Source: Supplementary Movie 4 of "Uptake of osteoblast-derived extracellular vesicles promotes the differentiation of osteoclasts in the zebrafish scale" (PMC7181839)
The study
The authors cut the scales of adult transgenic zebrafish (scales are thin bony plates in the skin) to make a fracture, then image and sort bone-resorbing osteoclasts and bone-forming osteoblasts to study how the two cell types communicate during osteoclast differentiation.

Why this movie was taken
It is part of the basic description of osteoclasts isolated from fractured scales. Cells with high trap:GFP were sorted by flow cytometry from trap:GFP; osterix:mCherry fish, 1 day after fracture, plated on a fibronectin-coated glass-bottom dish and filmed by confocal microscopy. Green is membrane-targeted GFP driven by the osteoclast gene trap; red is Lifeact-mCherry driven by the osteoblast gene osterix; blue is presumably the DNA dye Hoechst 33342 (the movie legend does not say). Single panel, two cells: the authors class the upper one, with more than three nuclei, as type-3, and the lower one, with some protrusions, as type-2. Methods give one image every 30 s for cells; the file may repeat frames. Total duration and scale are not stated.

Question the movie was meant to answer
How do osteoclasts of these two morphological classes behave in culture over time, in motility and shape?

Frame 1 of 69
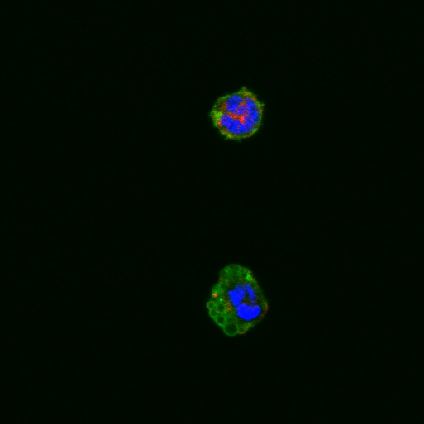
These two cells are osteoclasts, bone-resorbing cells of the monocyte-macrophage lineage. Their precursors normally mature and fuse into multinucleated cells, which grip bone through actin-rich adhesions and secrete acid and enzymes, including TRAP. Here they were taken from scales one day after fracture and placed on fibronectin, an integrin ligand but not a resorbable mineral, so the movie tests shape and motility rather than resorption.

The type-3 cell is compact and nearly round, with little sign of spreading. Its DNA, in several lobes or nuclei, fills most of the section, and trap-driven membrane GFP marks a thin rim with short projections. One optical section cannot settle the number of nuclei. The type-2 cell is larger and asymmetric: its DNA sits off-centre, a broad bulge extends at one end, and GFP-lined, dark-centred compartments crowd one flank. These are probably vacuoles, though some at the edge could be membrane blebs.

Both cells also contain Lifeact-mCherry, strongest between the DNA lobes of the type-3 cell and in small spots in the type-2 cell. Because osterix is an osteoblast gene, this signal may be material taken up from osteoblasts, perhaps in vesicles, but low expression by the osteoclasts themselves or autofluorescence remains possible. Motility cannot yet be judged.

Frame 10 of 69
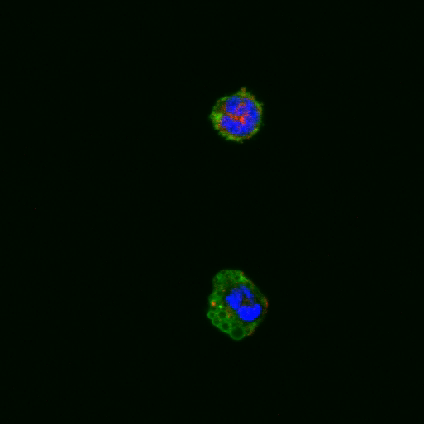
The type-2 cell swivels in place rather than migrating. Its whole body, bulge, compartments, Lifeact-mCherry spot and DNA turn together by about 14 degrees, so that the compartment-rich flank swings away from the type-3 cell, while the body moves only about 3% of its length. The broad bulge keeps its shape through the turn and only faces a new direction, and the same compartments stay in the optical section, so the cell turns as a rigid body flat on the dish and does not roll over. It is probably held loosely, perhaps at one small contact about which uneven pulling or fluid could swing it.

The type-3 cell barely moves, so stage drift does not explain the turn. Only five different images fall in this interval, which is about two minutes at one image every 30 s. The GFP-lined compartments keep their size and order for that time, but ordinary blebs can take one to two minutes to retract [PMC4632591], so their persistence only begins to favour vacuoles.

The type-3 cell stays round and unspread, with its DNA lobes and the Lifeact-mCherry between them almost unchanged. Only its short surface projections alter slightly.

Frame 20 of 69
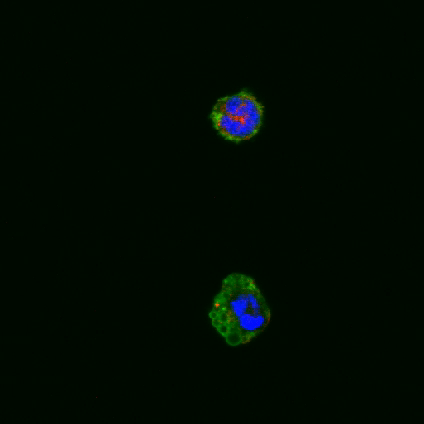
The type-2 cell now turns back, undoing its earlier swing of about 14 degrees and ending close to its first orientation. Its GFP-lined compartments, DNA lobes and the Lifeact-mCherry patches on opposite flanks shift round together, so the whole cell is swinging rather than its contents streaming inside a fixed outline. A reversing turn of this kind suggests a cell rocking about a loose hold, and it argues against steady rotation driven in one direction.

The body also moves by a little under a tenth of its length, mostly away from the type-3 cell, which stays put. No leading edge or trailing tail forms in this section, so nothing yet shows directed crawling; weak or uneven grip on fibronectin is a likely cause. Thin protrusions flat against the dish could lie below the section.

The bulge, the notch beside it and the largest compartment keep their size and shape as the cell turns, so no contraction of the cortex is visible. The compartments' persistence further favours vacuoles over short-lived blebs.

The type-3 cell remains round and unspread; only a small surface projection shortens.

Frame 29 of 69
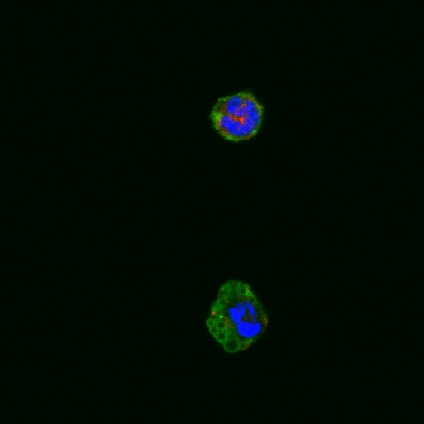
The type-2 cell now shifts more than it turns. Its DNA lobes, GFP-lined compartments and blunt bulge all move together by about a tenth of a cell length, away from the nearly stationary type-3 cell, while the body rocks by about six degrees and swings most of the way back. The bulge trails, but no thin protrusion or spreading edge appears in front, where the largest compartment still sits. The notch beside the bulge and the rest of the outline keep their form, so the cell advances without the cycle of protrusion and retraction that crawling cells usually show. A loosely held cell slipping or being nudged by fluid would look like this; traction from contacts below the section is also possible.

The compartments on the flank keep their arrangement, still fitting persistent vacuoles. The Lifeact-mCherry spot near them flickers and ends about a third dimmer, but it changes by as much from one image to the next, so this is not evidence of degradation.

The type-3 cell retracts a short surface projection but remains round and unspread.

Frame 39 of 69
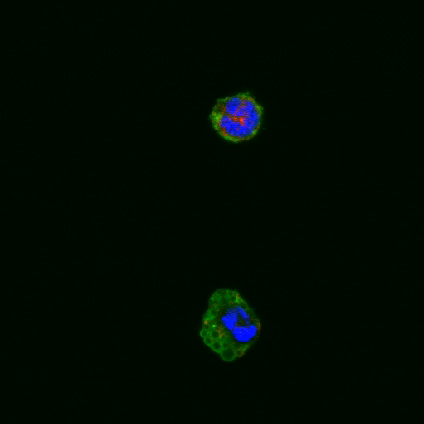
The type-2 cell keeps drifting away from the nearly stationary type-3 cell, covering about a seventh of its length and rotating several degrees. It first moves straight away, then slips toward its compartment-rich flank, nearly pauses, and moves on. Uneven release of weak fibronectin contacts could produce this rhythm, though loose slipping still fits. Repeated shifts away make net displacement more convincing, but the leading side still has no thin spreading protrusion. The scattered Lifeact-mCherry cannot rule out actin activity there, because it may have come from osteoblasts rather than marking this cell's own cortex.

The bulge, the largest compartment and the smaller ones on the flank keep their sizes and positions relative to one another, so the cell is carried along without being remodelled and gives no clear sign of making new vacuoles. The DNA lobes still enclose the same gap.

The type-3 cell stays round and unspread, with only slight changes in its surface projections.

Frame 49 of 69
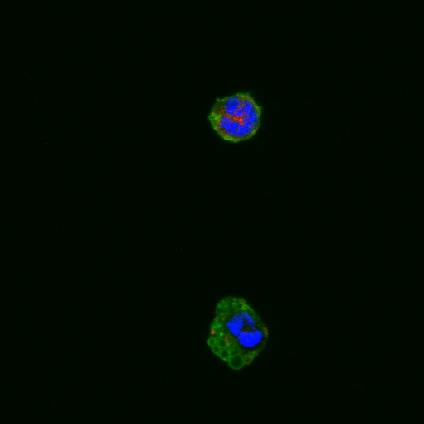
The type-2 cell moves in an intermittent way: it shifts little for roughly the first half of the interval, slips toward its DNA-rich flank, then moves farther from the type-3 cell. The total shift is about a seventh of its length. The sideways slip reverses the earlier one toward the compartment-rich flank, so only the drift away from its neighbour persists. Pausing and then slipping fits weak adhesions giving way one after another, but passive slipping would also fit, and no flat leading protrusion appears.

The largest GFP-lined compartment, still at the leading end, keeps its diameter and its position against the outline. Its long persistence favours a vacuole pressing on the cortex, though a stable bleb is possible. The DNA lobes and the bulge also keep their arrangement, so the slip again leaves the cell's shape unchanged.

The type-3 cell remains round, unspread and nearly in place, with only minor changes in its surface projections.

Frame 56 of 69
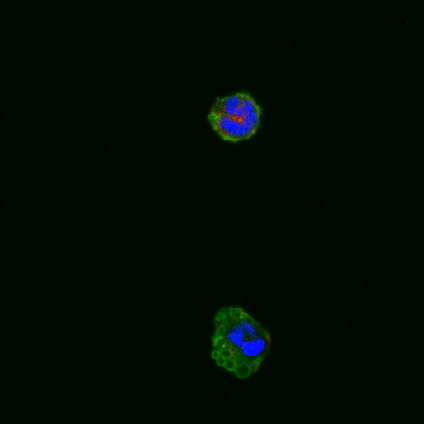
The type-2 cell makes another pause-and-slip move away from the type-3 cell, shifting about an eighth of its length and turning about nine degrees. Its outline advances little at first, then the largest GFP-lined compartment, the bulge and the DNA move together late in the interval. The DNA does not lead: it starts slightly behind the outline, catches up, and ends level with it, and offsets this small are expected if the channels are scanned one after another while the cell moves. There is therefore no sign that contraction pulls the contents ahead of the rim. Repeated shifts in one direction strengthen the case for net displacement, but without a spreading front or any change of outline, passive slipping remains possible.

The flank compartments keep their order and their positions in the body, further support for persistent vacuoles. The Lifeact-mCherry spot near them brightens briefly, then becomes faint. Given its earlier fluctuations, movement out of the section is as plausible as loss.

The type-3 cell remains round, unspread and nearly in place, so its compact state has persisted alongside its neighbour's movement.

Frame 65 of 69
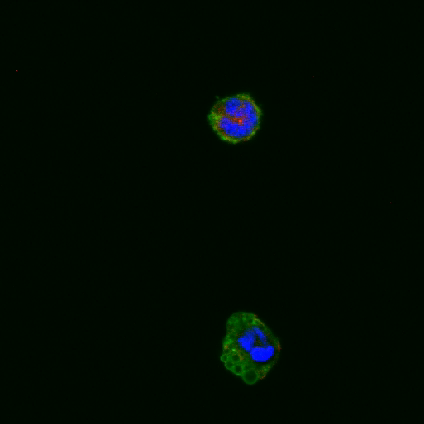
The type-2 cell again slips in two steps, but in two directions. It first moves sideways toward its DNA-rich flank, almost pauses, and only late in the interval moves farther from the type-3 cell, about a seventh of its length in all. The DNA, compartments and bulge travel together, rocking by several degrees and ending about five degrees back from where they began. Contacts releasing at different places could explain the change in direction. The path is therefore less straight than the earlier shifts suggested, and with no thin spreading edge on either side, passive slipping remains possible.

The largest GFP-lined compartment keeps its size and its place at the edge of the cell, which still suggests a vacuole. The Lifeact-mCherry spot on the compartment-rich flank brightens a little before dimming again, so the earlier fading was not complete loss. It does not recover its early brightness, and Lifeact-mCherry elsewhere in both cells has also fallen since the start, which fits bleaching together with small movements through the section.

The type-3 cell stays round, unspread and essentially in place.

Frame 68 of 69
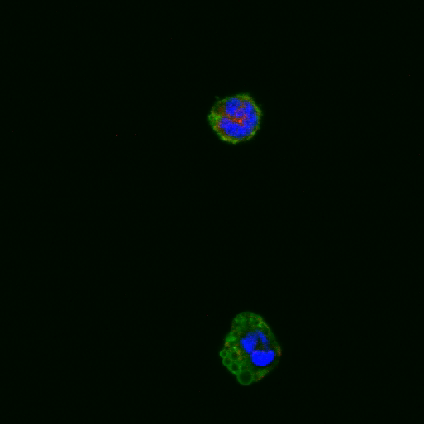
The type-2 cell swings round in place rather than moving farther from its neighbour, and it does so between two successive images, about 30 s apart. Its bulge shifts toward the DNA-rich flank while the largest GFP-lined compartment at the opposite end shifts the other way, a turn of roughly twelve degrees with almost no net displacement. The turn brings the cell back near its starting orientation. Neighbouring compartments and the Lifeact-mCherry patches on both flanks follow it. A remaining attachment could act as a pivot while contacts elsewhere release, but a passive swivel would look similar.

The DNA lobes turn the same way and stay with the outline, with no clear shift of their own, so there is no sign of the nucleus moving independently of the body.

The bulge and compartments keep their shape and order, still fitting vacuoles in a cell turning as one piece, and the type-3 cell stays round, unspread and in place.

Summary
Osteoclasts are bone-resorbing cells of the monocyte-macrophage lineage. Their precursors normally fuse, then grip mineral through actin-rich adhesions. On fibronectin, the movie shows shape and motility, not resorption. The 69 frames contain 29 different images; at one every 30 s they span about 14 minutes.

The type-3 cell stays round and unspread, with lobed DNA filling most of its section. It shifts about 6% of its diameter, changing only small projections. The type-2 cell moves roughly 0.65 of its length relative to its neighbour by frame 68, mostly away from it, in pauses and slips; its path is about one cell length. Sideways moves reverse. It turns about 14 degrees by frame 10, turns back by frame 20, reaches about 19 degrees by frame 56 and finishes near its first orientation, so the turning is rocking. Through all this its outline, bulge and compartments stay essentially unchanged: it moves as a rigid body, neither remodelling nor rolling over. Weak, uneven adhesion could explain the motion, but passive slipping remains possible.

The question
The movie answers partly. The two cells differ in displacement: the type-2 cell travels and rocks (compare frames 1, 10, 20, 39, 56 and 68), while the type-3 cell stays nearly in place, so stage drift is far too small to explain the difference. They do not differ much in shape change, since both keep their form. The authors' legend calls the type-2 cell actively migrating. Its repeated steps in one main direction are compatible with that, but they do not establish it, because no spreading front or change of outline appears in this section; thin protrusions against the dish could lie below it. In Supplementary Movie 3, type-2 cells do change outline continually as they travel, about three and a half times as far in image terms over the same number of images, while a round type-1 cell stays put. This cell is therefore a slow, unusually rigid example. The two cells here do not visibly touch or fuse. One cell per class, in one section with no scale, cannot show how either class generally behaves.

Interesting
The type-2 cell's heading lies within about 15 degrees of those of all three type-2 cells in Supplementary Movie 3. A shared flow, tilt or chemical gradient could bias them all, though the relative orientation of the fields is unknown. The agreement is measured; the cause is a guess. Rotating the dish between recordings, filming inert beads beside the cells and inhibiting actin or myosin would separate flow from crawling.

The type-2 cell keeps a cluster of GFP-lined, dark-centred compartments in the same order and size from frames 1 to 68. They could be endocytic vacuoles, a stress response to sorting, or stable blebs. Fourteen minutes exceeds the one to two minutes in which ordinary blebs retract [PMC4632591]. Persistence is clear; identity is moderately certain. Z-stacks, fluid-phase dextran, lysosomal dyes and a viability dye would decide, and the viability dye would also test whether such a rigid cell is healthy.

The type-3 cell holds Lifeact-mCherry between its DNA lobes throughout, whereas the type-2 cell has scattered, fluctuating spots. The signal falls by about 28% in the first and 41% in the second, against about 10% for GFP, probably by bleaching; the type-2 cell's flank spot falls to about a third. The origin could be osteoblast material, weak osterix expression or autofluorescence, and remains uncertain. Test with spectral controls, lysosomal co-staining, osterix transcript detection and coculture with labelled osteoblasts.

The type-3 cell is smaller in section than the type-2 cell, although fusion usually enlarges cells. Its DNA might be one lobed nucleus, or several nuclei in a poorly spread cell. Confidence is low from one section. Nuclear-envelope staining, three-dimensional volume and DNA content would decide.

